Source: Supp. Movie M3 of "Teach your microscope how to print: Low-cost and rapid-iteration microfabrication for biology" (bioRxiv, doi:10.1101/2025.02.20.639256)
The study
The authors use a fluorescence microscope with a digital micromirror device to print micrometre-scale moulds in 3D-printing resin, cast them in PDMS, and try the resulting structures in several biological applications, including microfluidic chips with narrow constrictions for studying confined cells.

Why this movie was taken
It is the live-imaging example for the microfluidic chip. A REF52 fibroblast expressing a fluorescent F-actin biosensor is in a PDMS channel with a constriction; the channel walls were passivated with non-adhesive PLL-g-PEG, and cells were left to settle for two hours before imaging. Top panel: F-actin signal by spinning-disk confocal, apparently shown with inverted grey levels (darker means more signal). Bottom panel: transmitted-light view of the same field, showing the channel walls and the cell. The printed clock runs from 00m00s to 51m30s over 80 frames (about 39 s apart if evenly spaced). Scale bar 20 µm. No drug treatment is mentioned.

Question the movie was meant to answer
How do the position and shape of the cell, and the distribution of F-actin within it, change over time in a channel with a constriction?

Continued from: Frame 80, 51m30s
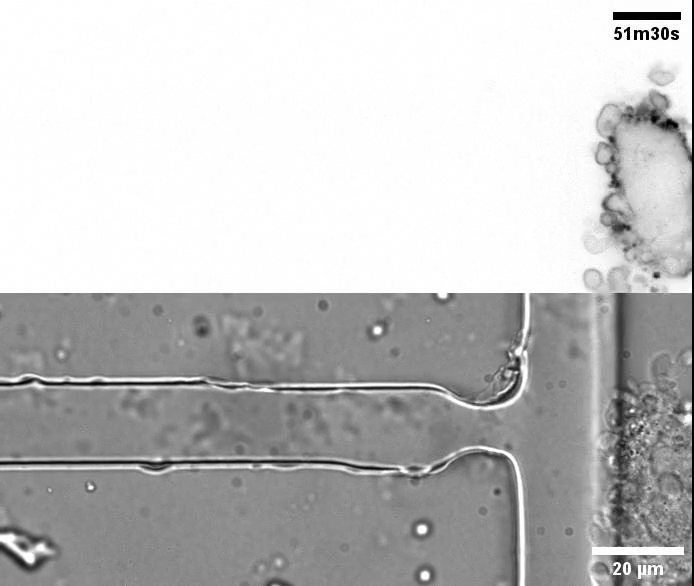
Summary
The fibroblast gets through the constriction mainly as a pressurised bag of cytoplasm in a contractile actin shell, rather than by crawling. At 00m00s it spans the neck, with dense F-actin caps on its two free ends, little along the walls, and its probable nucleus (a smooth, F-actin-poor oval) about 30 µm behind the neck. From about 8 min the caps bleb: cortex opens, cytoplasm probably bulges out, and F-actin rebuilds there. Rear and nucleus move 7-8 µm forward by about 16 min, then stall until about 32 min, as if the two ends pressed against each other. From about 33 to 41 min they advance again while the front yields at changing sites. The nucleus spans the neck at 43m40s and is out by 44m19s. Between 43m40s and 46m17s the rear collapses forward about 23 µm, roughly 17 times its earlier average speed. The cell clears the neck by about 48 min, then jumps about 26 µm in 39 s, probably carried by flow. It ends at 51m30s still blebbing, with a beaded cortex. Myosin and pressure were not measured, so contraction as the driver is inferred.

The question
The movie answers it clearly for visible position and shape, but only partly for F-actin. The cell changes from a body-and-bulb shape (00m00s) to a shorter rear and irregular, blebbing front (22m09s, 43m40s), then a broad front with a short rear cone (46m17s), and finally leaves the neck (by 48m53s). F-actin goes from two thick end caps to broken, repeatedly rebuilt caps, then to a beaded rim, without prominent stress fibres. One confocal plane cannot give total F-actin or volume, and the cell is partly outside the field at the end. With one cell and no unconfined control, the movie cannot show that the constriction caused these changes.

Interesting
First, the rear speeds up as the smooth oval enters the neck, from about 0.8 to 2.3 µm/min, and most of its collapse comes after the oval is out (up to 18 µm/min). The nucleus may act as a plug, with moderate confidence; nuclei in other channels also enter slowly and then accelerate [PMC11338266]. Rising pressure in a shrinking rear lobe, flow pulses or loss of wall friction could also explain it. Label the nucleus, track flow with beads, and compare enucleated cells.

Second, cortical openings move between shoulder and far edge as earlier ones reseal (23–45 min), and an F-actin patch inside the bulb shifts about 2 µm toward the shoulder when it opens. Reinforcing one site may shift failure to the next-weakest, with cytoplasm surging into each breach. I am confident of the pattern, less so of the cause. Image membrane, actin and myosin together in 3D, then ablate cortex locally and see whether other blebs retract.

Third, the caps start without obvious blebs, yet blebbing begins within about 8 min and continues outside the neck. Rising contractility, weak adhesion or phototoxicity could be responsible; strong confinement raises cortical myosin II and enlarges blebs in zebrafish progenitor cells [PMC4328143], but I cannot separate these here. Vary light dose, compare adhesive coatings and unconfined cells, and inhibit ROCK or myosin II with a light-stable inhibitor.

